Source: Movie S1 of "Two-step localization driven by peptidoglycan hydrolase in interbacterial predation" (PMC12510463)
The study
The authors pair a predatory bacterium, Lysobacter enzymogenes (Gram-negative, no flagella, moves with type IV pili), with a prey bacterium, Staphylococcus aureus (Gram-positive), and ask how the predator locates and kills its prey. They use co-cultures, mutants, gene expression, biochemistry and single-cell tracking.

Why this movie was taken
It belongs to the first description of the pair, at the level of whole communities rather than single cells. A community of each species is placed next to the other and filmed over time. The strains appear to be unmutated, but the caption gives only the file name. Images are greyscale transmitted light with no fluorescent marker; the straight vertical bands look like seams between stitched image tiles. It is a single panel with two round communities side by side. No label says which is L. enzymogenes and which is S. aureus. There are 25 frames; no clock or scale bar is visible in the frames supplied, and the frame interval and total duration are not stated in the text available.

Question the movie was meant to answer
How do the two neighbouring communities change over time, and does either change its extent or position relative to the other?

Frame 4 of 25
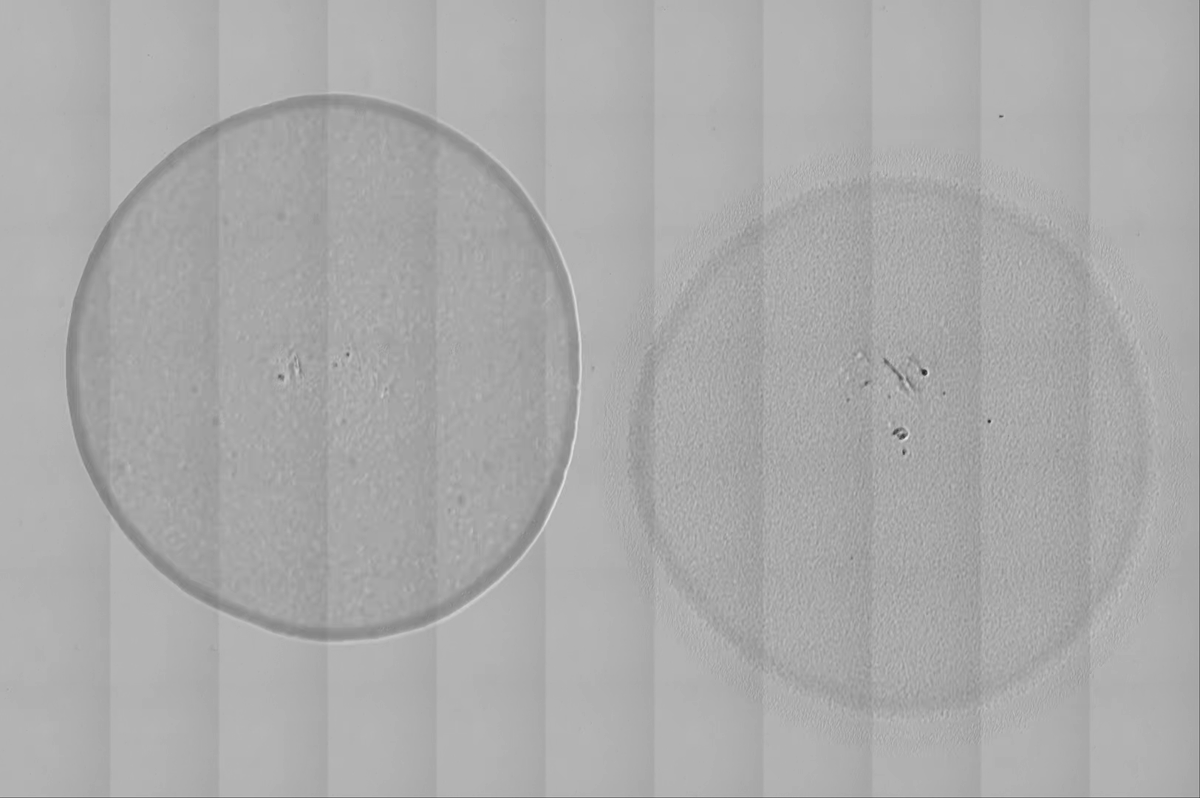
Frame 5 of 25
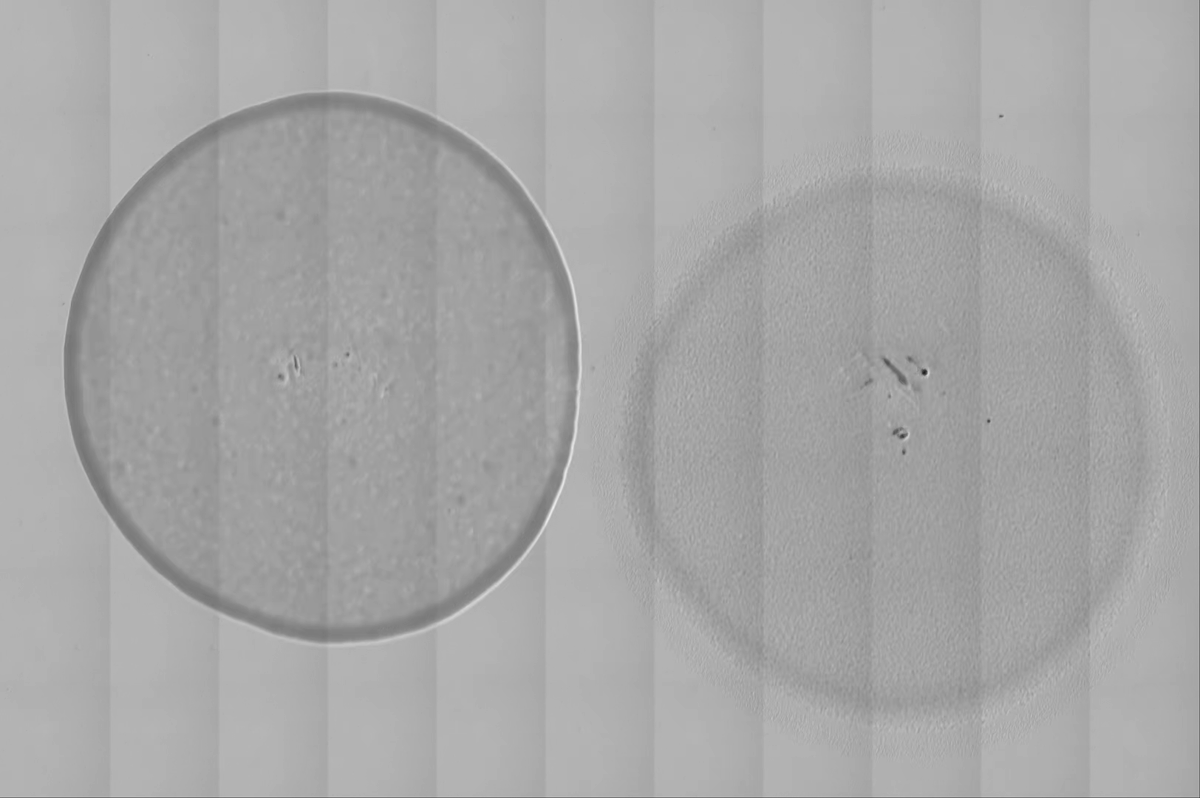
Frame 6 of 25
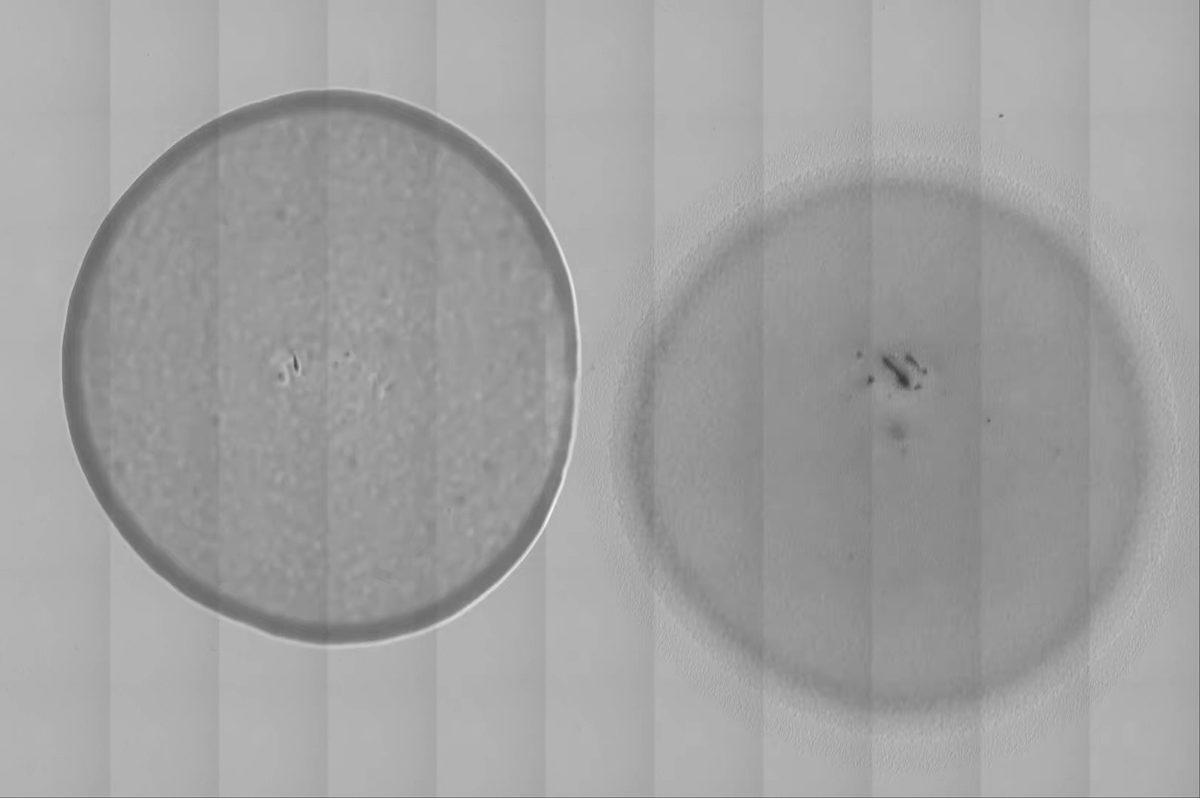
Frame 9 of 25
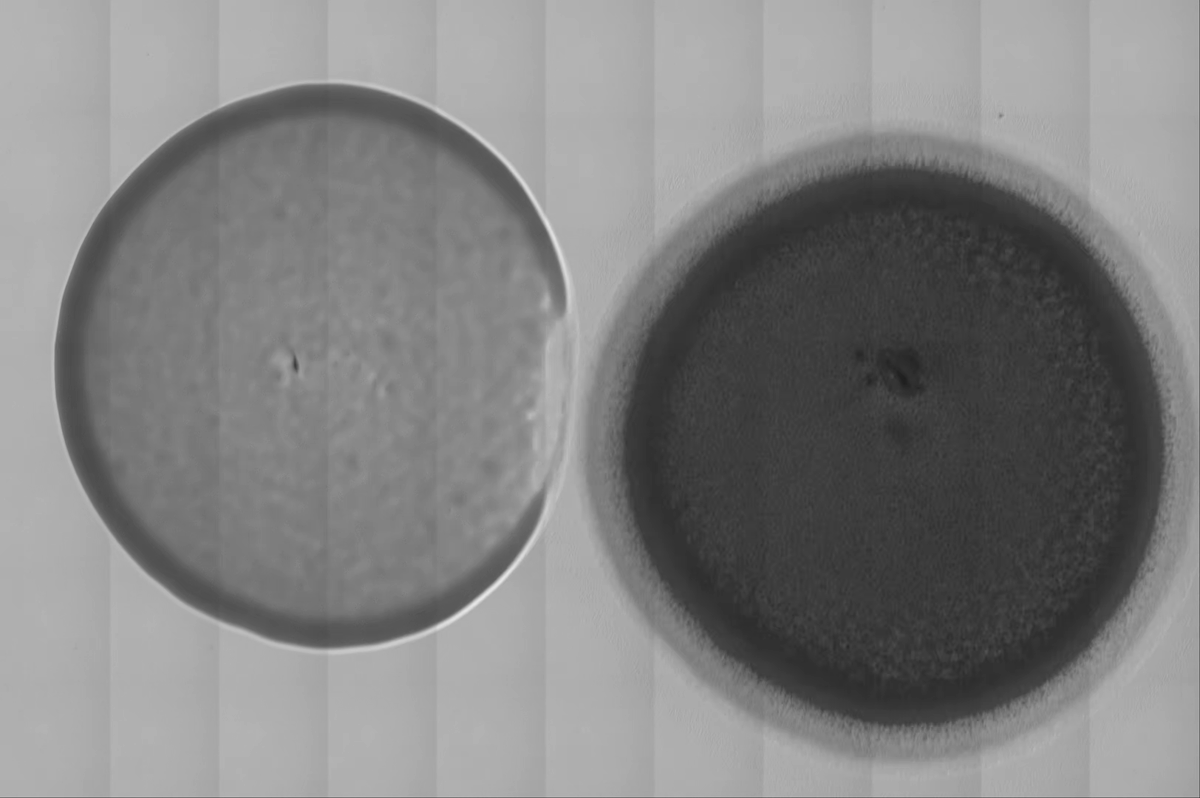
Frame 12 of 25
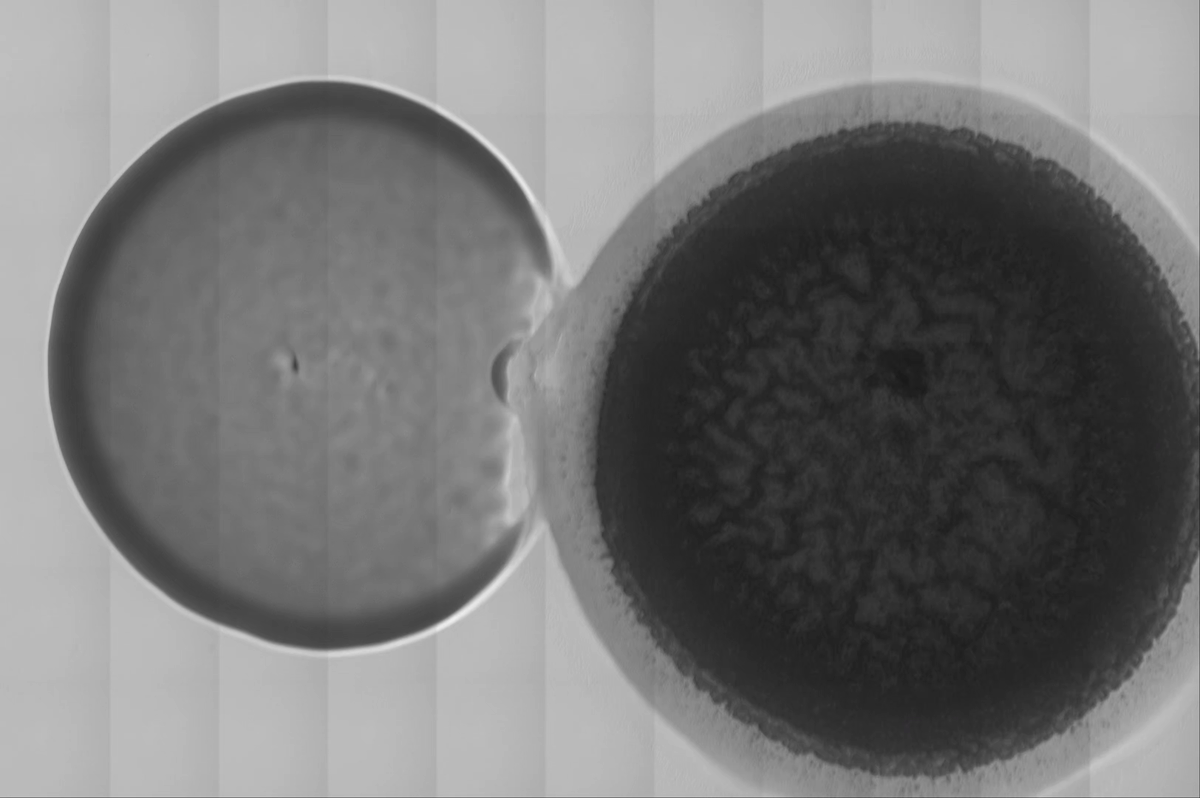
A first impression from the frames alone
Predator-wide darkening begins at the same frame as contact and first prey damage. Seen: the probable L. enzymogenes community stays almost transparent to frame 5, darkens in its interior at frame 6 and is nearly opaque by frame 9. Frame 6 is also when its fringe reaches the prey and the prey edge first opens. The darkening covers the whole community and does not start on the prey side. Inference: killing may depend on a community-wide switch in density or physiology (matrix, pigment, secreted lytic factors), so contact might only coincide with it. A diffusing prey cue is possible but would predict a gradient. Ordinary exponential thickening is the simplest alternative.

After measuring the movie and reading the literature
Predator colony darkens by growth, not by contact
In one movie the predator colony darkens everywhere at about the time its thin leading edge meets the prey, but the darkening began frames earlier and does not lead on the prey side, so it most likely reflects ordinary thickening; a brief colony-wide speed-up at that frame remains unexplained.

The decisive controls do not exist here: no predator-alone spot, no second gap, no reporter, and the other two movies are single-cell recordings. Everything below is one colony pair, and cause is untested.

A spot of the predator Lysobacter enzymogenes grows beside a spot of Staphylococcus aureus. The first reader saw the predator darken at the frame when its edge met the prey and the prey first opened, and proposed a community-wide switch.

The darkening is real and colony-wide, but it starts earlier: 22 of 22 patches had risen measurably by frames 4-5. Optical density runs 0.008, 0.015, 0.030, 0.075, 0.167, 0.312, 0.452 over frames 3-9, then levels near 0.75, roughly doubling every frame through frame 8. Such a curve looks empty, then suddenly dark.

One result goes against a plain growth curve. The step into frame 6 is faster than the step before in 22 of 22 patches, under both baselines, and the prey spot does not share it. It is not sustained, and the largest absolute gain comes two or three steps later. A change of state, a thin layer becoming multilayered, or focus could each do this; I cannot separate them.

There is no prey-side lead: the prey side is darker in 5 of 9 paired patches at frames 6 and 7 and 0 of 9 at frames 8 and 9. The colony centre leads at frames 6-7.

'Contact' needs splitting. A thin fringe reaches the prey at about frames 5-7; the dense predator body arrives near frames 10-11. The fringe advances steadily on the prey-free side and equally fast toward the prey at frames 2-4. The facing rim lags at frame 6 and clears from frame 7 while the far rim darkens. So the three events fall within one or two frames of each other, once.

The simplest reading is growth and spreading in parallel (about 65%). At some flanks the rim thins before fringe texture is detected, and Figs 1D and 5E show prey edges cut back across a gap in 10% TSB. These fit the secreted hydrolase the paper already proposes, but unseen fringe cells or sideways spread would look alike.

The paper cites the movie only for directional movement; no main figure plots this timing, and supplements were unavailable. I score it low: a mostly ordinary growth curve with an unsupported switch and one small unexplained speed-up.

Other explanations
1) Community-wide physiological switch (matrix, pigment, lytic secretion), about 15%. For: 22 of 22 patches speed up at 5->6 together, and the facing prey rim lags from frame 6. Against: the speed-up is not sustained, absolute gain peaks at 7->9, and OD cannot separate physiology from thickness. No link to killing was tested.

2) Diffusing prey cue darkens the predator, about 3%. A prey-side lead is absent (5/9, 5/9, 0/9, 0/9 pairs at frames 6-9). A fast-mixing cue with no gradient is not excluded.

3) Optical effect behind the 5->6 speed-up (focus, layering, early baseline), about 15%. Local and corner backgrounds agree and the prey lacks the bump, which speaks against illumination or timing error; focus on the predator alone is not excluded.

4) Separate question, prey damage by fringe contact versus secreted factor: undecided. Facing centre (0 to +20 degrees) has fringe texture at about frames 5-8 and brightens at 7-8, compatible with contact (a fixed background speck or seam contaminates 0 degrees). At -15 and -20 degrees the rim brightens at 9-10 but texture is flagged only at 11 and 12. At +45 and +50 degrees rim transmittance is 0.54 and 0.47 at frame 12 (0.38-0.41 farther away) with texture near background. That hints at diffusible action, but fringe cells spreading sideways inside the prey edge would look the same, and a weak fringe could be missed.

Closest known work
Nearest: PMC12510463 (source, opened). Same pair and assay; already shows spot growth, invasion and a secreted hydrolase acting on prey wall. Left over as new: only the timing measurements, including the one-frame speed-up, in one movie.

PMC8460266 (opened): Myxococcus invading E. coli colonies; same kind of colony imaging. Killing there is contact- and motility-dependent (Kil); different species; no predator-wide darkening in the passages read.

PMC4408182 (opened): L. enzymogenes OH11 extracellular enzymes and WAP-8294A2, active against MRSA. Same species and plausible diffusible killers; no colony timing in the passages read.

PMC8463545 (abstract only): quorum-sensing component RpfG regulates Lysobacter antifungal production; bears on a population switch, no prey colony.

PMC7305183 (abstract only): L. capsici bacteriolytic enzymes and vesicles.

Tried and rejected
- Prey-to-far gradient at onset: not found in halves, sectors or 9 pairs; late asymmetry is detected, so the measure works.
- Pure noise as cause of the 5->6 speed-up: rejected, 22 of 22 patches agree. This went against my first reading that it was negligible.
- Sustained switch at frame 6: not seen; the next step is already slower in 22/22 (frame-1 baseline) or 14/22 (no baseline) patches.
- Background, seams, unequal frame interval: local and corner references agree; exposure-like step only at frame 11; prey lacks the bump.
- Dense-body contact at frame 6: rejected; only the sparse fringe is near then.
- Contact versus diffusion by angle: suggestive, not decisive; contaminated by seams and by the prey's own expanding edge.
- Fringe tracking on the facing side fails from frame 5; top tracker misfires at frames 11 and 13.

